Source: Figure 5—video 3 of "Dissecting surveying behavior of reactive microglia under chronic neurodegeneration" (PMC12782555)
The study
The authors film acute brain slices from mice infected with prions, and from uninfected controls, to examine how microglia and related myeloid cells behave around neurons in chronic neurodegeneration.

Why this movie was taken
It is one of a set describing individual myeloid cells in infected cerebral cortex. The slice is from a Cx3cr1/EGFP mouse (EGFP replaces part of Cx3cr1) infected with the SSLOW prion strain, at the early clinical stage (125–128 days after inoculation). Green is EGFP, expressed in all myeloid cells, resident or infiltrating. Blue is Hoechst, a nuclear stain; the caption calls these neuronal nuclei, but no separate neuronal marker is shown. Single panel; numbers 1–3 mark EGFP-positive cells, and dashed rectangles surround 2 and 3. One frame every 5 min for 3 h, 10× objective, z-stacks with 2 µm steps. Scale bar 20 µm. The file looks like a screen recording; any player bar or clock is not experimental time.

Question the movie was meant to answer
What do the bodies and processes of the numbered cells do over time relative to nearby neuronal cell bodies?

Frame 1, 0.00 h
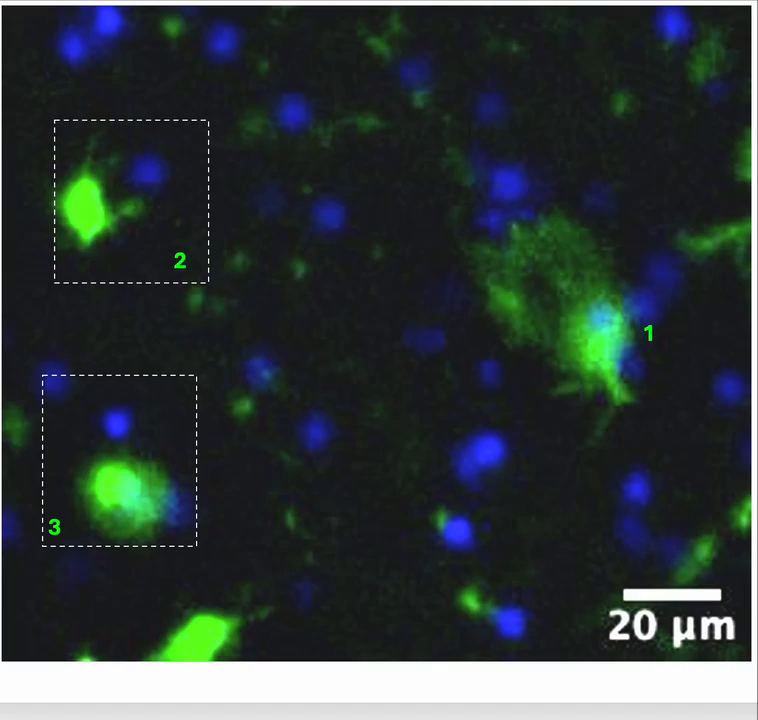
These are myeloid cells, mostly microglia but possibly including infiltrating macrophages, living among neurons in prion-infected cortex. In healthy brain, a microglial body stays largely in place while fine branched processes extend and retract, sampling synapses and cell bodies and responding to cues such as ATP. Chronic prion disease makes microglia reactive, and fixed tissue shows them partly wrapped around viable neurons, with complete encircling rare (PMC11601909). The movie asks whether such contacts are stable or whether whole cells move between neighbours.

At the start, the three numbered cells lack the long, evenly spread arbor of homeostatic microglia, which fits a reactive state, and they differ from one another. Cell 1 is polarised: its EGFP-rich body, overlapping Hoechst signal, sits at one edge of a thin, broad lamella that curves around a darker centre, with short spiky processes at the opposite end. That hollow could hold a cell body or a large vacuole, but no clear nucleus shows inside it. Cell 2 is compact, with a short, swollen-tipped process near a neighbouring nucleus. Cell 3 is rounded, its dimmer side overlapping or abutting Hoechst signal, possibly its own nucleus or a neighbour's.

Hoechst is not specific to neurons, so neuronal identity is presumed. Cell 2's body shows almost none, although it must hold a nucleus, so these myeloid nuclei may stain weakly and Hoechst overlap may mark a neighbour. That overlap may also reflect depth rather than engulfment.

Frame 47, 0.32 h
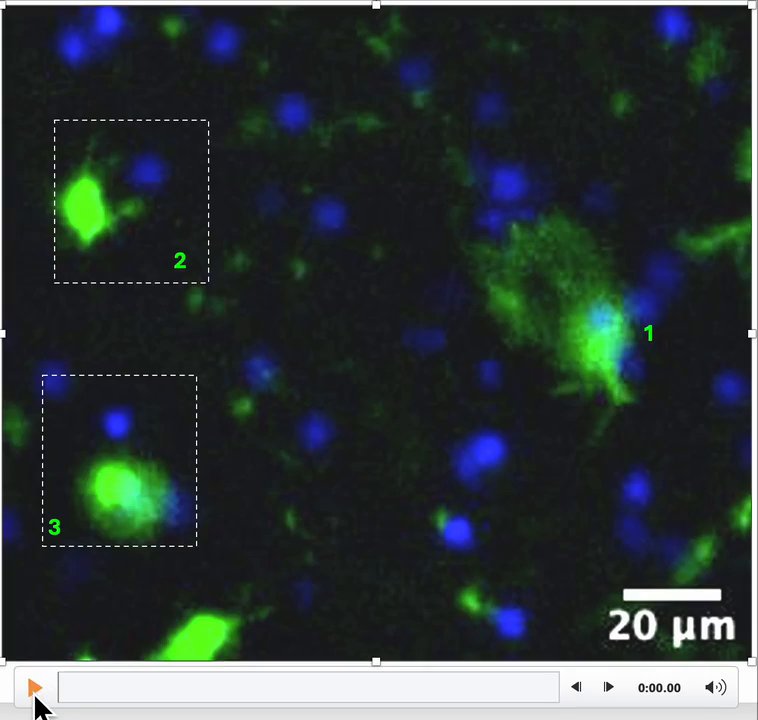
The myeloid cells show no biological change here, and this stillness should not be read as stable contact with neurons. Cell 1's lamella, the short process of cell 2 and the outline of cell 3 are all identical to the start, as are the nuclei around them. The player has not yet begun the recording, so this is probably still the first time point, and the labelled 0.32 h is not elapsed time in the slice.

In other work, microglial processes extend and retract by micrometres within minutes, so living cells filmed for about 20 minutes would be expected to show at least small changes at their fine tips. Whether these reactive cells hold their positions against neighbouring cell bodies or move between them therefore remains untested, and the starting shapes are the baseline for judging it.

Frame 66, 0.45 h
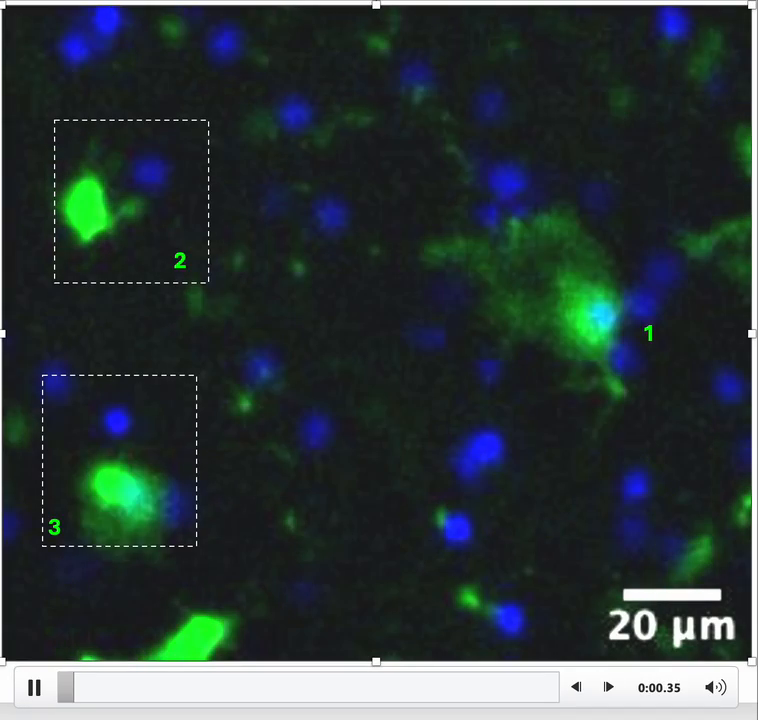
Cell 1 is reorganising as a polarised, crawling cell, the first real movement now that playback has started. Its lamella has pushed a blunt protrusion about 9 µm farther from the body, while the EGFP-rich cytoplasm has withdrawn from the opposite end, carrying the body's centre about 5 µm forward and leaving a thin tail and fewer spikes. The surrounding nuclei barely shift, so slice drift cannot explain this. Arp2/3-driven actin growth at the front and actomyosin contraction at the rear probably power it. If this is one 5-min step, the front advanced roughly 2 µm/min.

The Hoechst-positive nucleus under cell 1's body has hardly moved while the body slides across it, so it more likely belongs to a neighbour, although a lagging nucleus of the cell's own is possible. The retreat also exposes an adjacent nucleus, suggesting that the overlap there was transient. The hollow in the lamella has largely filled in, which weakens the idea of a stably enclosed neuronal body.

Cell 2 keeps its position and short process; cell 3's dim margin spreads slightly while its body stays put.

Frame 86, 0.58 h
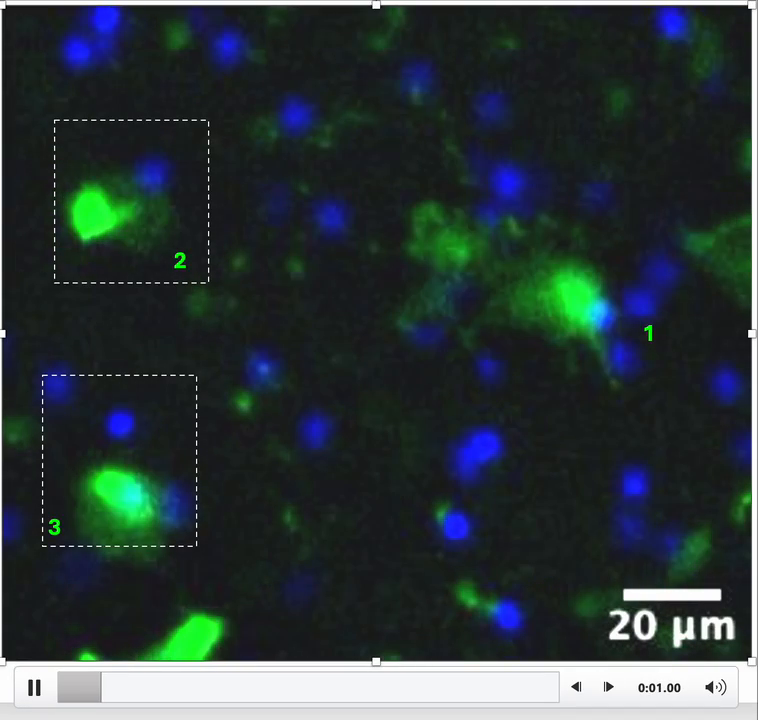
Cell 1 keeps sliding its body forward as its edges remodel, but more slowly. EGFP-rich cytoplasm has flowed about 5 µm toward the front over two image updates, probably 10 min, most of it in the first, while the tail thins and fades. The front first swells into a lobe, then ruffles and splits, with a faint second arm reaching two dim nuclei. Meanwhile the broad lamella between front and body thins, so membrane and cytoplasm are probably being redistributed by actin-driven protrusion and rear contraction, though some of the sheet may have left the focal plane.

The nucleus under the body still stays put as the body slides off it, which strengthens the case that it belongs to a neighbour that the cell is leaving; a lagging microglial nucleus remains possible.

Cell 2's short process widens into a faint veil alongside the neighbouring nucleus, suggesting it has begun exploring that cell. Cell 3's body elongates slightly over its Hoechst-positive region without leaving its place.

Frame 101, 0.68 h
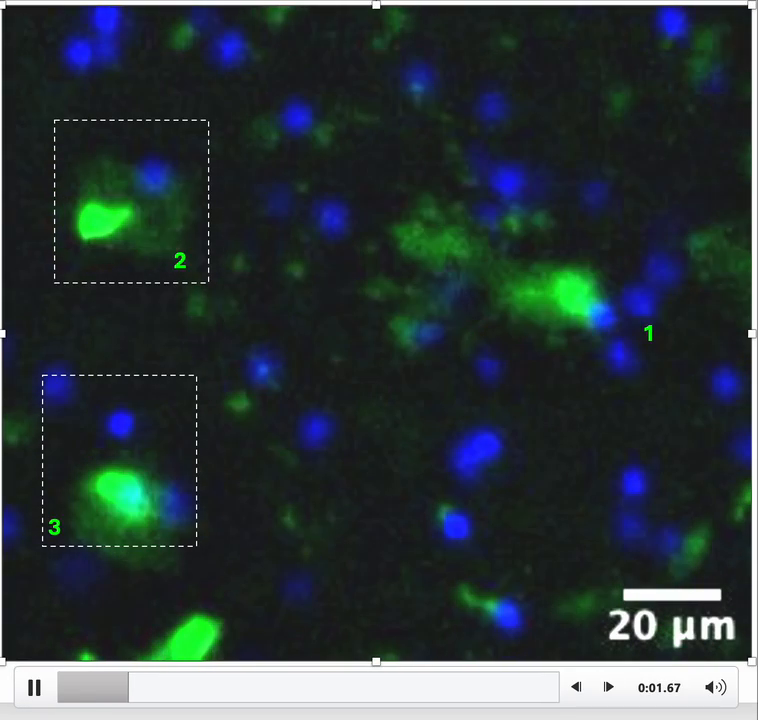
Cell 2 has now begun to spread over its neighbour. Over two image updates, probably 10 min, its faint veil widens into a sheet about 20 µm across, first past the far side of the adjacent nucleus and then around the near side. Meanwhile its compact body shrinks into a wedge pointing into the sheet and shifts about 2 µm that way. The body probably feeds cytoplasm into an actin-driven lamella, thin enough for its EGFP to look dim. This could be the start of wrapping a neuronal body, but the sheet may lie above or below the nucleus rather than around it.

Cell 1 withdraws its tail, yet its body barely advances and still abuts the nucleus I described it leaving, so that departure is incomplete. Its cytoplasm stretches forward while the leading lobe spreads a few micrometres and the second arm brightens beside a dim nucleus; protrusion is outpacing body movement.

Cell 3's body stays over its Hoechst-positive region, showing that neighbouring cells behave independently.

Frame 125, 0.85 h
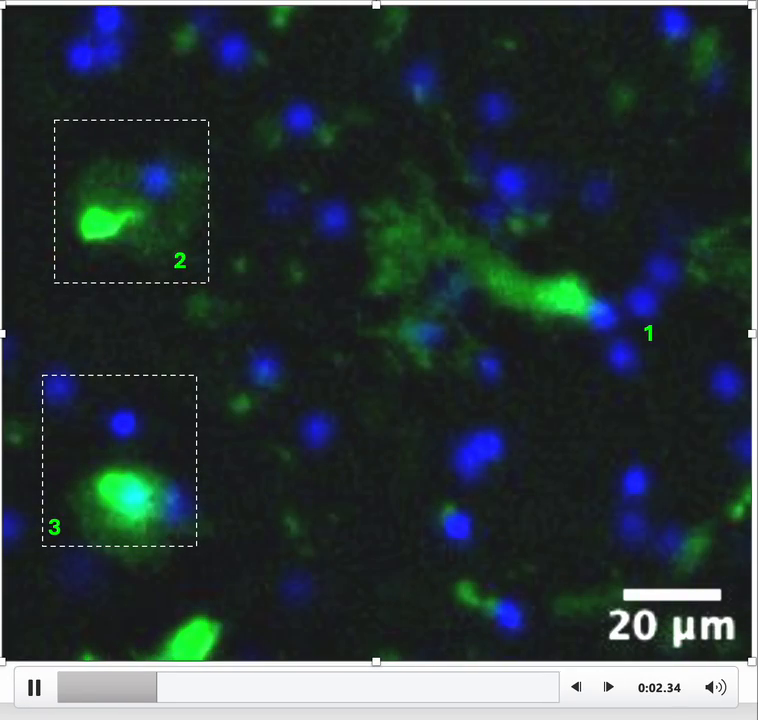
Cell 1 is pulling itself into a long stalk with a spreading fan at its front. Over two image updates, probably 10 min, the lamella first breaks into fine fringes while its leading edge gains only about 1 µm; in the second update the edge advances about 4 µm as the wide body narrows and EGFP-rich cytoplasm forms a continuous bridge into the fan. The faster advance therefore comes with the narrowing, as if contraction along the body squeezes cytoplasm into a front that actin is also extending. The second arm sends spikes around a dim nucleus, so the two arms now flank a pair of nuclei, though enclosure in depth is unproven.

The rear stays against the same Hoechst-positive nucleus and tapers to it, so it may still be anchored there. This keeps alive the possibility of a lagging nucleus of its own.

Cell 2's sheet extends a few micrometres farther past its neighbour while its body narrows into a tapered stalk, supporting transfer of cytoplasm into the veil. Cell 3 stays over its Hoechst-positive region.

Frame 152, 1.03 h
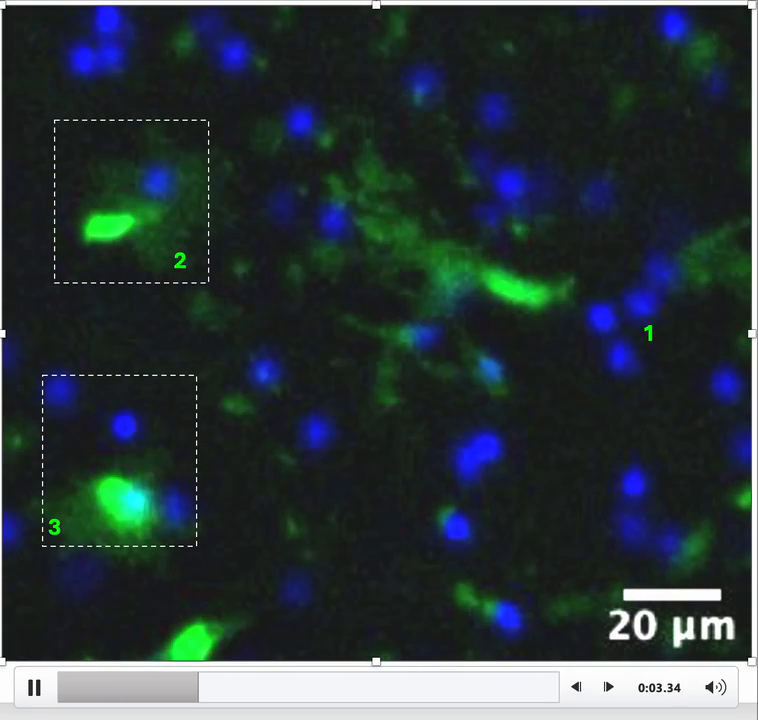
Cell 1 has released its rear contact, so the whole cell is now moving between neighbours. Over three image updates, probably 15 min, its EGFP-rich body shortens and slides about 10 µm forward, accelerating with each step and leaving a thin trailing tail and a clear gap beside the Hoechst-positive nucleus. That nucleus stays put with no EGFP left over it, so it belongs to a neighbour rather than being a lagging nucleus of cell 1. Cell 1's own nucleus probably travels in the compact body, its Hoechst hidden by EGFP or weak staining.

The front advances a similar distance, breaking into patchy ruffles that reach another nucleus, while its lower flank withdraws. The second arm thins into branches, and EGFP appears over a third nucleus. Cell 1 thus probes several neighbours at once while abandoning another; adhesion loss and rear contraction probably let the body catch up.

Cell 2's body elongates and edges about 2 µm toward its neighbour, while its sheet thins on the side away from that nucleus. Cell 3 spreads a faint margin outward, but its body remains in place.

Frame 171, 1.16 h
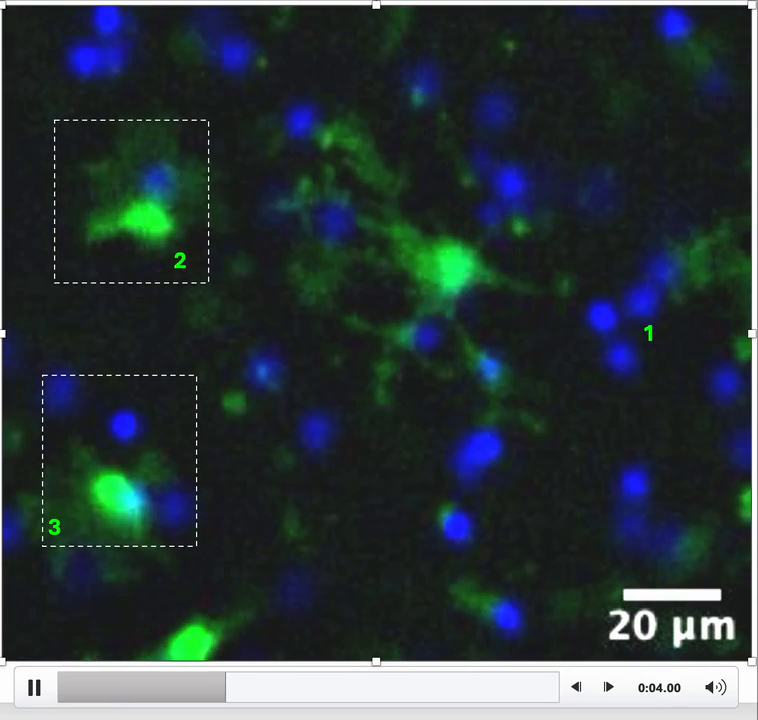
Cells 1 and 2 are both moving their bodies into territory their lamellae explored first, so protrusion leads and the body catches up in a jump. Over two image updates, probably 10 min, cell 1's EGFP-rich body travels about 13 µm into the base of its arms, nearly 10 µm of it in the first step, then rounds up. A thin tail remains behind, either a retraction fibre or a rear process. Rear contraction probably drives this, squeezing the nucleus forward, although Hoechst haze already at the new site leaves its location uncertain.

Cell 1's broad front splits into slender processes that pass either side of one nucleus and reach others, while a faint branch extends beyond the third nucleus. The front has already shrunk in the first update, before nuclei soften in the second, so a change of focal depth explains only part of this. The cell now sits as a hub sampling several neighbours, none clearly enclosed.

Cell 2's body shifts about 8 µm, mostly in the first step, to abut its neighbouring nucleus, trailing a short tail as its veil extends past the far side. This strengthens the case for body-to-body contact, though not engulfment. Cell 3's body stays put while its margin grows more ragged.

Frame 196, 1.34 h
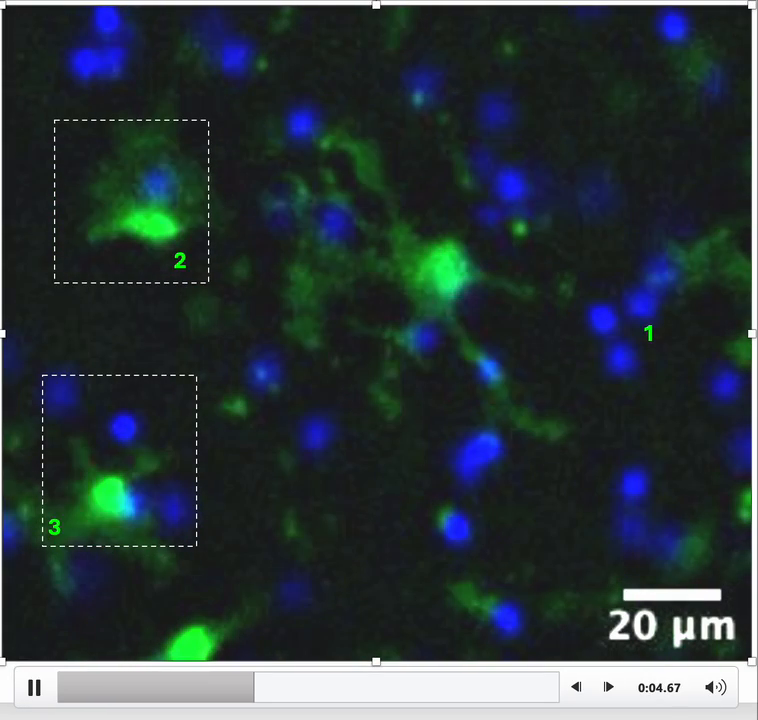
Cell 1 has switched from travelling to local exploration: after its jump, the body rounds up and creeps only about 2 µm over two image updates, probably 10 min, while its arms remodel. The broad base of its leading arm narrows to a thin stalk, and spikes around one flanked nucleus thin out. Meanwhile a faint central sheet spreads several micrometres into the space between nuclei, and the branch passing the third nucleus thickens and lengthens by about 5 µm. Actin is probably being redirected among competing protrusions, without a single dominant front to pull the body.

Cell 2's body flattens into a crescent beneath its neighbouring nucleus, with the veil now filling in around the other sides. This suggests adhesive spreading on the neuronal surface and strengthens the case for partial wrapping, though closure in depth remains unproven.

Cell 3's body rounds up and withdraws part of its EGFP overlap with the Hoechst-positive region, while its ragged margin resolves into short radial processes. It too is active, but without leaving its place.

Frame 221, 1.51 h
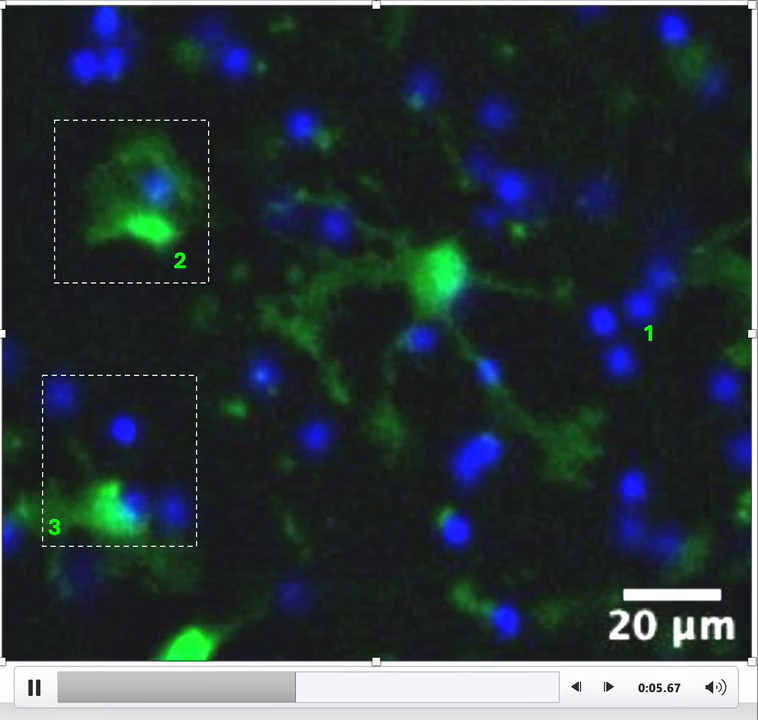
Cell 1 is redistributing its protrusions while its body holds its place, so arms can be swapped without the cell migrating. Over three image updates, probably 15 min, the former leading arm thins, breaks up and largely withdraws, leaving slender processes near the flanked nuclei. The central sheet gains a branch about 10 µm long between other nuclei; its far part appears first as a separate patch, so the link probably ran out of focus. The branch past the third nucleus opens into a fan about 14 µm wide. Competition for actin and membrane could explain this exchange. The thin rear tail persists with little change in reach, longer than a passive retraction fibre might be expected to last, so it may be a living process.

Cell 2's veil sharpens into a rim arching around its neighbour from the crescent-shaped body, strengthening the case for a cup-like wrap, with depth still unresolved.

Cell 3 reverses its rounding: its radial processes fade as the body spreads irregularly along the Hoechst-positive nucleus and outward from it.

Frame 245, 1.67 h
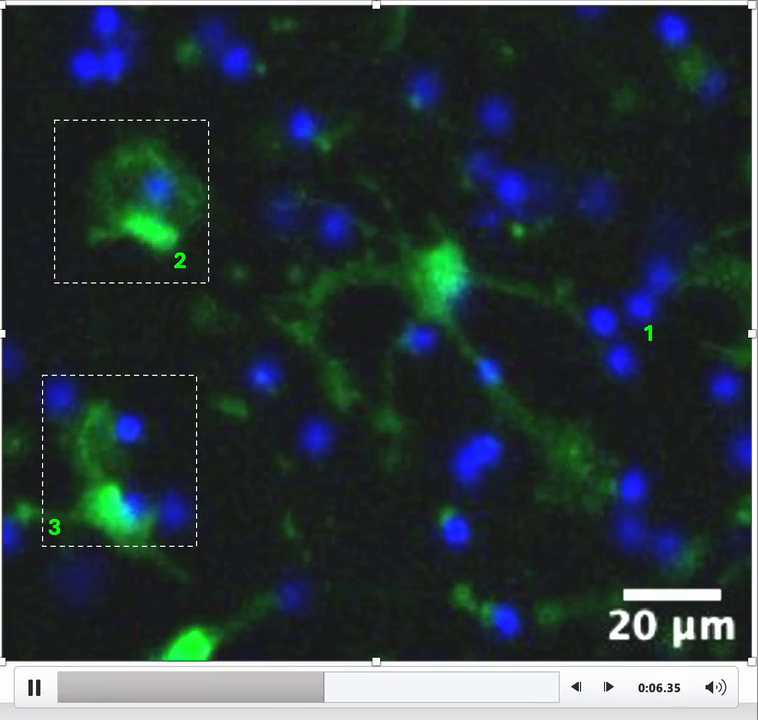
Cell 3 has begun surveying a second neighbour without moving its body, so it can sample at a distance from a fixed site. Over two image updates, probably 10 min, it first strengthens a faint, thin process that already pointed toward a nearby nucleus, then widens it into a curved lamella about 15 µm long that bends beside that nucleus. Meanwhile the diffuse margin on its outer flank shrinks, as if membrane and actin were moved from one protrusion to another. The brightest cytoplasm stays against the original Hoechst-positive nucleus, so the new contact adds to the old one.

Cell 1 keeps its body still while its distal fan advances about 4–5 µm to touch another nucleus, and its central sheet and old leading processes thin. Its rear tail strengthens and lengthens back toward the nuclei it crawled off, so it is a living process, not a passive retraction fibre, and leaving a neighbour does not end interest in it.

Cell 2's cup persists, its body slightly flatter beneath the nucleus: a comparatively sustained contact, though its rim looks more diffuse.

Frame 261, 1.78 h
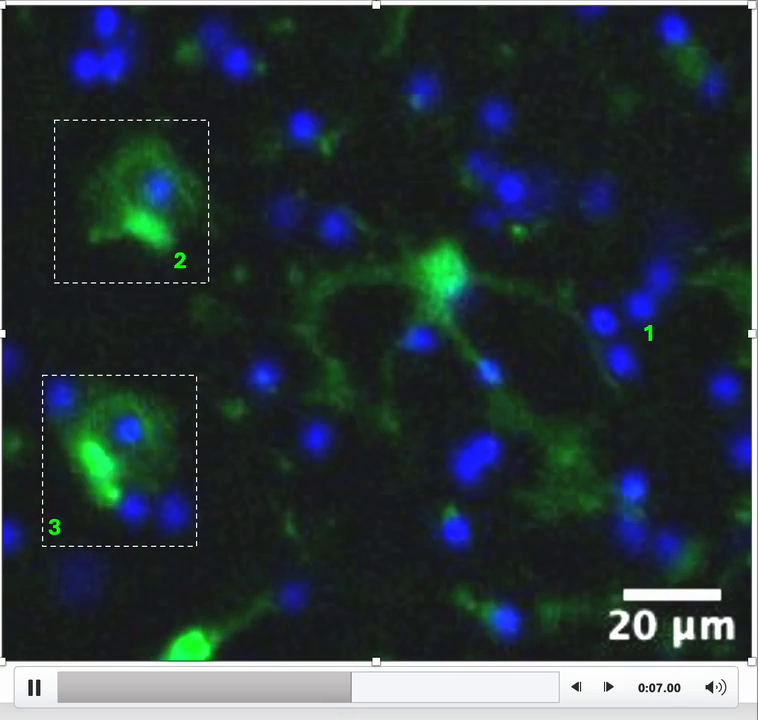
Cell 3 has switched neighbours, leaving one cell body and spreading over the next within two image updates, probably 10 min. In the first, its curved lamella grows around the second nucleus as a faint veil, its margins around the old contact withdraw and the body starts across, moving about 3 µm. In the second, the body slides another 6 µm or so along the veil's flank and flattens into a bar, with only a narrow tail near the original nucleus; bar and veil together now span about 20 µm. The original nucleus stays put, so it belongs to a neighbour, and the fixed-site sampling I described was a prelude to relocation.

Actin-driven spreading probably secures new adhesion before rear contraction pulls the body over. The result resembles cell 2's cup, which persists as its body shortens, suggesting a shared wrapping behaviour. The veil's size could fit a neuronal soma around its nucleus, but closure in depth is unproven.

Cell 1's body stays put as its distal fan broadens and its rear tail thins, curving past the nuclei it left earlier.

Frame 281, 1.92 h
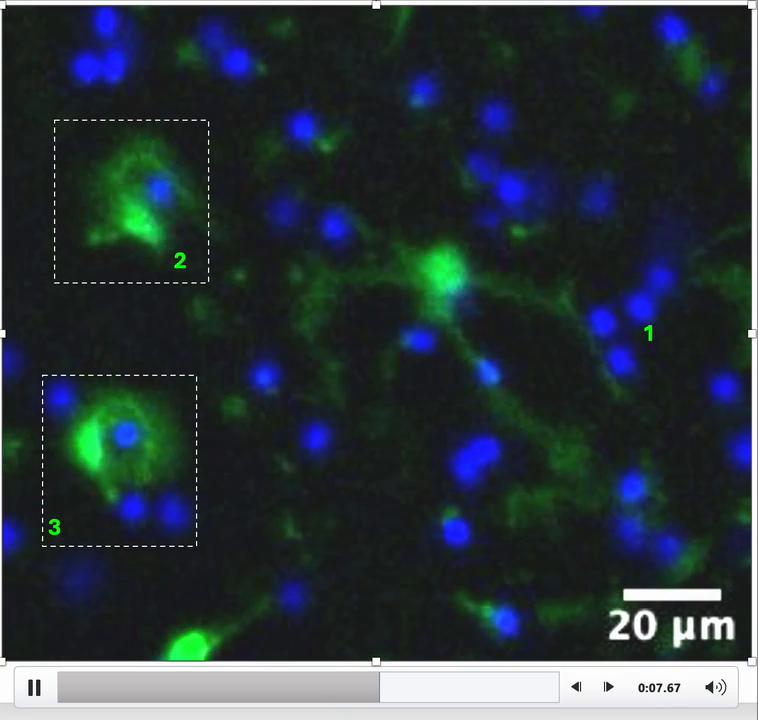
Cell 3 is consolidating its new contact: having crossed to the second neighbour, it now settles against that cell instead of moving on. Over two image updates, probably 10 min, its body slides only about 3 µm farther along the neighbour's flank and shortens from a bar into a half-moon, its flatter face toward the nucleus. The tail to the old contact shrinks to a thin remnant but still reaches it, while the veil brightens into a fuller ring around the new nucleus. Rear contraction probably delivers cytoplasm to the veil as adhesion flattens the body against the presumed neuronal soma. The ring strengthens the case for wrapping, but could still be a sheet above or below it.

Cell 2 keeps its cup while its body broadens into a wedge toward the nucleus, so holding a neighbour does not mean freezing in shape.

Cell 1's body stays put while its distal fan narrows and splits and the end of an older arm fades; its curved tail persists beside the nuclei it left. It continues broad sampling without settling on one neighbour.

